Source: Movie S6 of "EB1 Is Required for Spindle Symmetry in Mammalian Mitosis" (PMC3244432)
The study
The authors microinject monoclonal antibodies against EB1 (a protein that binds growing microtubule ends) or its partner APC into living NRK-52E cells (normal rat kidney epithelium, which stay flat during mitosis), and film the division that follows. A non-specific mouse IgG serves as control in other movies.

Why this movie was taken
It is an example of a cell injected with the EB1 antibody 1A11, used in the part of the study on spindle position. Target cells were chosen in prophase, before nuclear envelope breakdown, and filmed straight after injection; this cell was fixed when recording ended. Single-panel, phase-contrast, greyscale; no fluorescent marker is shown. Spindle poles are hard to place in phase contrast, so the authors used the chromosomes as a guide to their movement. Frames are stated to be 30 s apart (123 frames, so about 1 h if none were dropped). No clock or scale bar is visible in the first and last frames.

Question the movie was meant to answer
After injection of the EB1 antibody, where do the chromosomes and spindle lie within the cell, how are they oriented relative to its long axis, and does this change over time?

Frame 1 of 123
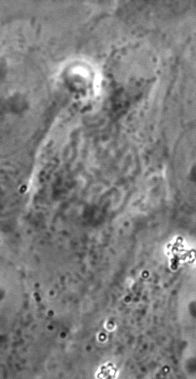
This flat kidney epithelial cell is in prophase: its chromatin has condensed into curled, thread-like chromosomes that fill a broad central nuclear region, with dense, granular cytoplasm beside it. I cannot trace a continuous nuclear envelope, so its integrity rests on the authors' choice of prophase cells. The chromosomes are neither gathered nor aligned, so there is no plate and no spindle axis to read yet. Phase-bright margins flank the nuclear region and suggest an elongated cell, though its far ends merge with its neighbours.

Normally, once the envelope breaks down, microtubules from the two centrosomes capture kinetochores and bring the chromosomes to a metaphase plate. Astral microtubules reach the cortex, where dynein pulls on them, helping to centre the spindle and, in many cells, align it with the long axis. EB1 rides growing microtubule plus ends and recruits partners such as APC, so it could link microtubule growth to cortical contact.

The injected antibody, 1A11, probably disturbs some of those interactions, though nothing here shows its effect so soon after injection. The test is where the chromosomes gather, and whether the plate, normally perpendicular to the spindle, stays central and keeps its orientation or wanders.

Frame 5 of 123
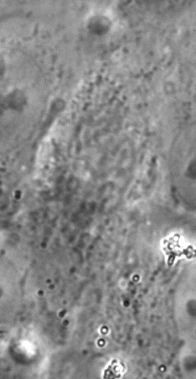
The cell is still before alignment: over about two minutes the chromosomes stay condensed and thread-like across the broad central region, with no plate and so no spindle axis to compare with the cell's length. The cytoplasm seems to change more. The dense patch at the upper end of the nuclear region gives way to separate granules, probably mitochondria and vesicles, which form a loose cap there. That change is nearly complete within the first 30 s, just as a floating body drifts off that end of the cell, so it may be partly optical rather than organelles dispersing. The dense cytoplasm at the opposite end spreads out more gradually. The margin toward the neighbour with the large interphase nucleus loses its thin bright edge while the other stays bright, which could mean local flattening as the cell recovers from injection.

The chromosome threads are a little less distinct but still traceable. The envelope could be close to opening, but granules have not clearly invaded the chromosomes' territory, so breakdown remains unproven. Nothing yet can be credited to the EB1 antibody, since spindle positioning has not begun to show.

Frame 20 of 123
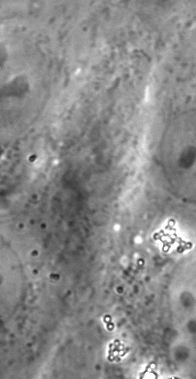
The cell has probably passed nuclear envelope breakdown and entered prometaphase. About 3 to 5 minutes into the recording, the chromosome threads lose their outlines and granular cytoplasm spreads across the area they filled. That strengthens the case for breakdown, although some of the blurring could be defocus.

Over the next five minutes, dense material gathers into a patch toward the lower part of the old nuclear region, with a fainter grey area above it. The patch may be chromosomes being drawn together by spindle microtubules, but dense cytoplasm already lay nearby, so I can't call it a plate or read a spindle axis from it.

The margin beside the neighbour with the large interphase nucleus becomes a lasting phase-bright ridge, so that edge has probably thickened or drawn in. This argues against the simple flattening I suggested earlier. Nine and a half minutes in, without an identifiable plate, the cell shows no positioning defect that could be pinned on the EB1 antibody.

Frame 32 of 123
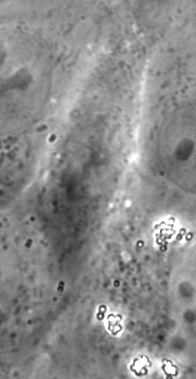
The cell is drawing in its sides as it moves through probable prometaphase. The margin opposite the large interphase nucleus becomes a phase-bright ridge over the second half of this interval, joining the one already present on the other side. The cell now stands out as an elongated body tapering toward its lower end. Partial mitotic retraction, driven by cortical actomyosin and loosened adhesion, would explain this even in a line that stays fairly flat.

Inside, the dense patch darkens, and an irregular arm reaches from it obliquely toward the ridge beside that nucleus. This is probably chromosomes being gathered by spindle microtubules, with the granular material below being organelle-rich cytoplasm. The clearer grey area alongside might be spindle, which excludes organelles, but no poles are visible.

The mass lies near mid-cell and its edges are too ragged to call a plate. At about 15.5 minutes, it gives a provisional position but no reliable spindle angle, and no evidence yet of an EB1-antibody effect.

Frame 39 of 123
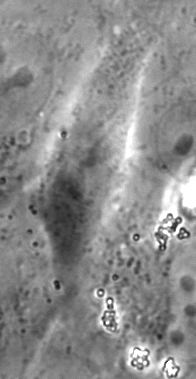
The cell is still contracting its sides in probable prometaphase, with no sign of anaphase at about 19 minutes. The margin beside the large interphase nucleus shifts slightly inward and its phase-bright ridge extends farther toward the lower end. Meanwhile the granular cytoplasm there compacts into a darker, sharply bounded wedge that narrows into a tail. Cortical actomyosin tension with loosened adhesion would thicken the cell in this way. Organelles crowded out of the spindle region could also add to the wedge's density.

The probable chromosomes barely shift: a dark clump remains at the top of the wedge, and a second patch lies obliquely beyond it, toward the ridge. Together they might be an uneven, forming plate tilted to the cell's long axis, but the paler gap between them and the dense cytoplasm make that a guess. The cell has changed shape more than its chromosomes have moved, so no spindle drift or rotation, and no EB1-antibody effect, can yet be read.

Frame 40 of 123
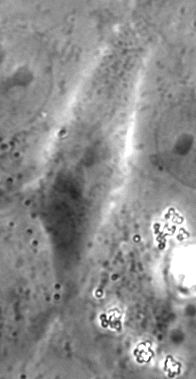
The probable chromosomes hold their place: the dark clump at the top of the granular wedge and the fainter patch lying obliquely beyond it, toward the large interphase nucleus, keep their positions and spacing. The cell is therefore still in probable prometaphase, without a clear plate, anaphase separation or any measurable spindle drift or rotation. A nominal 30 s is short compared with the usual pace of chromosome alignment, so this stillness says nothing for or against an EB1-antibody effect.

The cell's outline changes only slightly. The lower part of the ridge beside that nucleus looks more continuous and the wedge's edge a little cleaner, which fits continued cortical contraction but could also be a small focus change. The dividing cell itself changes no more here than in the neighbouring 30 s steps, so this looks like ordinary continuity, with no sign of lost recording time.

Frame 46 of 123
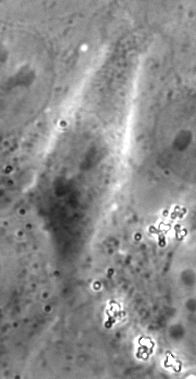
The probable chromosomes are resolving into two denser bodies, but the cell shows no clear progress toward division. At a nominal 22.5 minutes, the patch near the ridge beside the large interphase nucleus has become a compact, oblique bar, and the clump at the top of the wedge has a darker, better-defined knot. Tighter chromosome packing by spindle microtubules would explain this, though sharper focus may help.

The paler gap persists, which weakens my suggestion that the two form one uneven plate. The bar could instead be a small plate seen edge-on, with the clump being unaligned chromosomes or dense organelles. Early anaphase is another possibility, but the two bodies do not move steadily apart.

The wedge's lower tip fades and its edge loosens, so the compaction noted earlier has stopped or partly reversed, perhaps as organelles disperse. The flanking ridges hold. Without a secure plate, neither spindle rotation nor an EB1-antibody effect can be read.

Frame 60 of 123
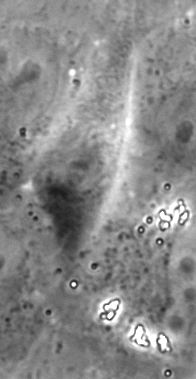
The cell remains without recognisable anaphase at a nominal 29.5 minutes, and its chromosomes are becoming harder to follow. The oblique bar first lengthens and leans over, its far end pointing more toward the ridge beside the large interphase nucleus. It then fades to a diffuse patch lying more nearly across the cell. If the bar is a plate seen edge-on, its spindle would be turning toward the long axis, but the bar could also be tipping out of view or rearranging. Softer nuclear outlines in the neighbours suggest that late defocus adds to the fading.

The granular wedge condenses again, absorbing the darker knot at its top, so that knot now looks more like packed organelles than unaligned chromosomes. The opposite lateral ridge fades before the neighbours blur, suggesting that margin relaxes or thins, while the other ridge persists. Rotation is now possible, but neither it nor an EB1-antibody effect is established.

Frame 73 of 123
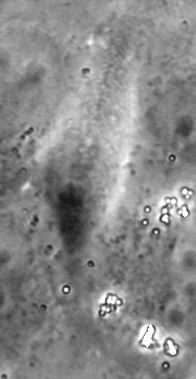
The cell keeps reshaping without recognisable anaphase or furrowing at a nominal 36 minutes. Its dense wedge loses its broad shoulders and narrows into a slimmer body lying roughly along the cell's long axis, with a dark, lobed knot at its top. The knot shifts slightly inward and toward the lower end, while the tip barely moves.

The opposite lateral ridge brightens and broadens again, so I was too quick to call that margin relaxed. Renewed cortical tension could thicken the cell there and squeeze the wedge.

The former bar stays diffuse even while neighbouring nuclei look sharp midway through, so defocus alone cannot explain its loss, and my possible rotation loses its main support. The knot's return reopens the possibility that it contains chromosomes. If so, they would lie off-centre toward the lower end, as weakened astral contact with the cortex might allow. Packed organelles remain equally plausible, so an EB1-antibody effect is still unproven.

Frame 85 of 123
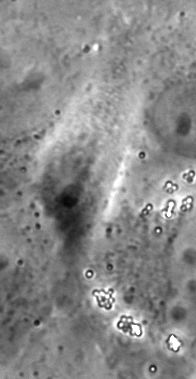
The dense wedge loosens again while its lobed knot tightens into one compact, rounded body. Granular cytoplasm spreads back out around and above the knot, restoring the shoulders lost earlier, and the lower tip fades. The narrowing I described was therefore temporary, and organelles are probably still redistributing.

The knot now stands apart from the looser granules, which modestly favours clustered chromosomes over a simple organelle pack, though it is no recognisable plate and could be another dense body. It stays nearly still, toward the lower end of the cell. If it is chromosomal, the mass is off-centre but not drifting, and its round profile gives no spindle angle.

The ridge beside the large interphase nucleus fades along its upper part but stays bright lower down, so that margin has probably thinned or relaxed locally. At a nominal 42 minutes there is no separation or furrow. That is not a sign of delay: a control-antibody cell filmed from prophase in the same study does not start separating its chromosomes until about 47 minutes. No EB1-antibody effect can be claimed.

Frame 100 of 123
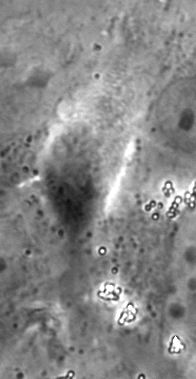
The dividing cell packs its dense cytoplasm into a shorter, broader wedge, but shows no chromosome separation or furrow at a nominal 49.5 minutes. The compact knot breaks up first, losing its round outline early in the interval and merging into dark, granular material. The neighbouring nucleus stays well defined, so defocus is unlikely to explain this. I gave the knot too much weight as clustered chromosomes: packed organelles now fit it better. By the end a paler, faintly streaked zone caps the wedge toward the upper end, and the spindle and chromosomes could lie there or be hidden in the wedge.

The margin beside the large interphase nucleus brightens into a straight ridge along its lower part only. The upper part stays faint, so tension or thickness differs along that edge. The opposite margin is more restless. Ruffle-like texture crosses the neighbour on that side and reaches this margin at about 45 minutes, so it may belong to the neighbour. A rounded swelling, perhaps a bleb, stands out on the margin in the last frame and is not a lasting feature.

The wedge stays off-centre toward the lower end, but with no identifiable plate it cannot stand in for the spindle. Neither spindle orientation nor an EB1-antibody effect can be read from it.

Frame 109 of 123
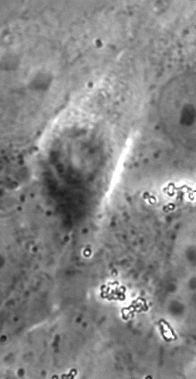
The dividing cell very probably enters anaphase in the last two minutes of this interval. First the wedge spreads toward the upper end as its thin lower tail fades. Then, from about 52.5 minutes, the material above it resolves into two sets of short, dark streaks with a paler zone opening between them: a curved, oblique band along the wedge's upper edge, and a fainter arc toward the upper end and the large interphase nucleus. By 54 minutes they are clearly parted. The same pale zone opens between separating chromosomes in a control-antibody cell of this study, which makes a vacuole or re-forming nucleus unlikely, though no DNA label confirms it.

The sets part near the middle of the cell's width, just above the dark granules, which are probably organelles kept out of the spindle. The wedge's off-centre position therefore misrepresents the spindle. The line joining the sets runs roughly along the cell's long axis but is tilted from it, with the far set nearer the large interphase nucleus.

The restless margin loses its swelling and smooths into a curved, phase-bright ridge, suggesting renewed cortical tension. Separation starts a few minutes later than in that control, but another control takes over an hour, so the timing shows no EB1-antibody effect.

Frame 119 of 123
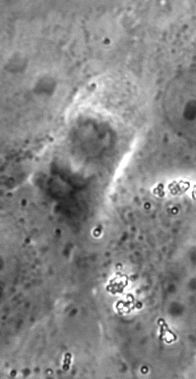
The cell carries its two probable chromosome sets apart in anaphase. Over five minutes their spacing grows by about two thirds, and a phase-bright cleft widens beside the lower set. One set remains the dark, oblique band along the organelle-rich wedge. The other is the streaked arc, now on the far side of a compact grey body toward the upper end. The grey body and cleft between them would be the spindle midzone.

The movement is lopsided. The arc advances four to five times as far as the band, while the neighbouring nucleus stays put, so stage drift does not explain it. Both sets also swing in the same direction by roughly 10–15°, coming closer to lying square across the cell, although the line joining their centres barely turns. EB1 helps recruit the dynein partner p150glued, and their binding is needed for astral microtubules to elongate at anaphase onset (PMC5354776). Weaker astral pulling at one pole could give such asymmetry, and the authors report asymmetric separation in another 1A11-injected cell. The crowded wedge might equally hold the lower set back, so the antibody's role is unproven.

The restless margin draws inward beside the body, but the opposite ridge stays straight, so no furrow is established.

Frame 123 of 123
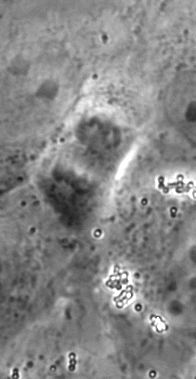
The cell continues its probable anaphase, but more slowly: the two chromosome sets gain only about a tenth more spacing over the last two minutes, with no abrupt step. The set at the upper end still does most of the moving and stays a lobed arc on the far side of its grey body, its streaks trailing back toward the other set as chromosome arms do when kinetochores lead. The opposite set keeps close to the wedge, whose tip does not retreat. The pale zone between them broadens, consistent with a spindle midzone, although the wedge's granules still hide part of the lower set.

The restless margin looks straighter beside the grey body, which weakens the furrow I considered. The ridge opposite shortens at its lower end, probably local relaxation.

Recording ends at a nominal 61 minutes without cleavage. The sets are spaced near the cell's long axis, still some 10–25° oblique to it, and the plates keep the squarer angle they had reached. The spindle axis can thus be inferred from the chromosomes, though the poles are unseen. The movie shows uneven separation but cannot by itself tie it to the EB1 antibody.

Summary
In mitosis, microtubules gather chromosomes while astral microtubules, pulled by cortical dynein, help place the spindle. EB1 on growing microtubule ends could help link these microtubules to the cortex, and the injected antibody is meant to disturb that. At 0 minutes the cell is in prophase, with condensed chromosome threads filling its centre. Thread outlines blur from about 3–5 minutes, so envelope breakdown is probable by 9.5. By 15.5 minutes the sides have drawn in, bordered by phase-bright ridges, and dense material has gathered near mid-cell. An oblique bar, possibly a plate, is clearest near 22.5 minutes and diffuse by 29.5. Granular cytoplasm, probably organelle-rich, forms a wedge toward the lower end that loosens and repacks until about 49.5 minutes. From about 52.5–54 minutes two dark sets part just above the wedge, very probably anaphase, since a control cell of the study opens the same pale zone between its chromosomes. Their spacing almost doubles between 54 and 61 minutes, mostly because the upper set moves. Recording ends without cleavage. Times assume the stated 30 s interval.

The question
The movie answers this best at its two ends. Chromosomes are secure at the start (frame 1), broadly central. From frame 106 the separating sets show the spindle again: it lies near the middle of the cell's width, above the off-centre wedge, and its axis runs roughly along the long axis, some 10–25° oblique. Between frames 109 and 123 both sets swing by about 15–20° toward lying square across the cell, while the line joining them barely turns; the upper set travels nearly four times as far as the lower. In between, position and angle are unknown. If the oblique bar (frames 46–56) was an edge-on plate, the spindle later turned by nearly a right angle, but no such turn can be followed. No DNA label confirms the sets, and one cell cannot tie any of this to the EB1 antibody.

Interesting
1. The granular wedge repeatedly packs and loosens on one side of the cell (frames 39–109). Organelles may be excluded unevenly from the spindle, or pushed by cortical contraction. The cycling is fairly certain; its cause is not. Labelled mitochondria, DNA and tubulin, filmed with control IgG and 1A11, would separate these.

2. The lateral ridges fade and brighten independently: the one beside the large interphase nucleus stays bright low down while its upper part fades (frames 60–109), and the other margin shows a brief swelling, perhaps a bleb (frame 100). This could mean locally varying actomyosin tension, which might itself shift the spindle. Confidence is moderate, since focus affects phase brightness. Myosin-light-chain and membrane reporters in 3D, with a ROCK inhibitor, would test it.

3. Anaphase is lopsided (frames 109–123): one set advances while the other stays against the wedge. In the control-antibody cell the two sets' travel differs less, by about twofold. Weakened astral pulling at one pole would fit an EB1 block, but the crowded wedge or cell shape could also hold one set back. Confidence in the asymmetry is good, in its cause low. Tracking histone- and centrosome-labelled cells, several each with control IgG and 1A11, would decide.

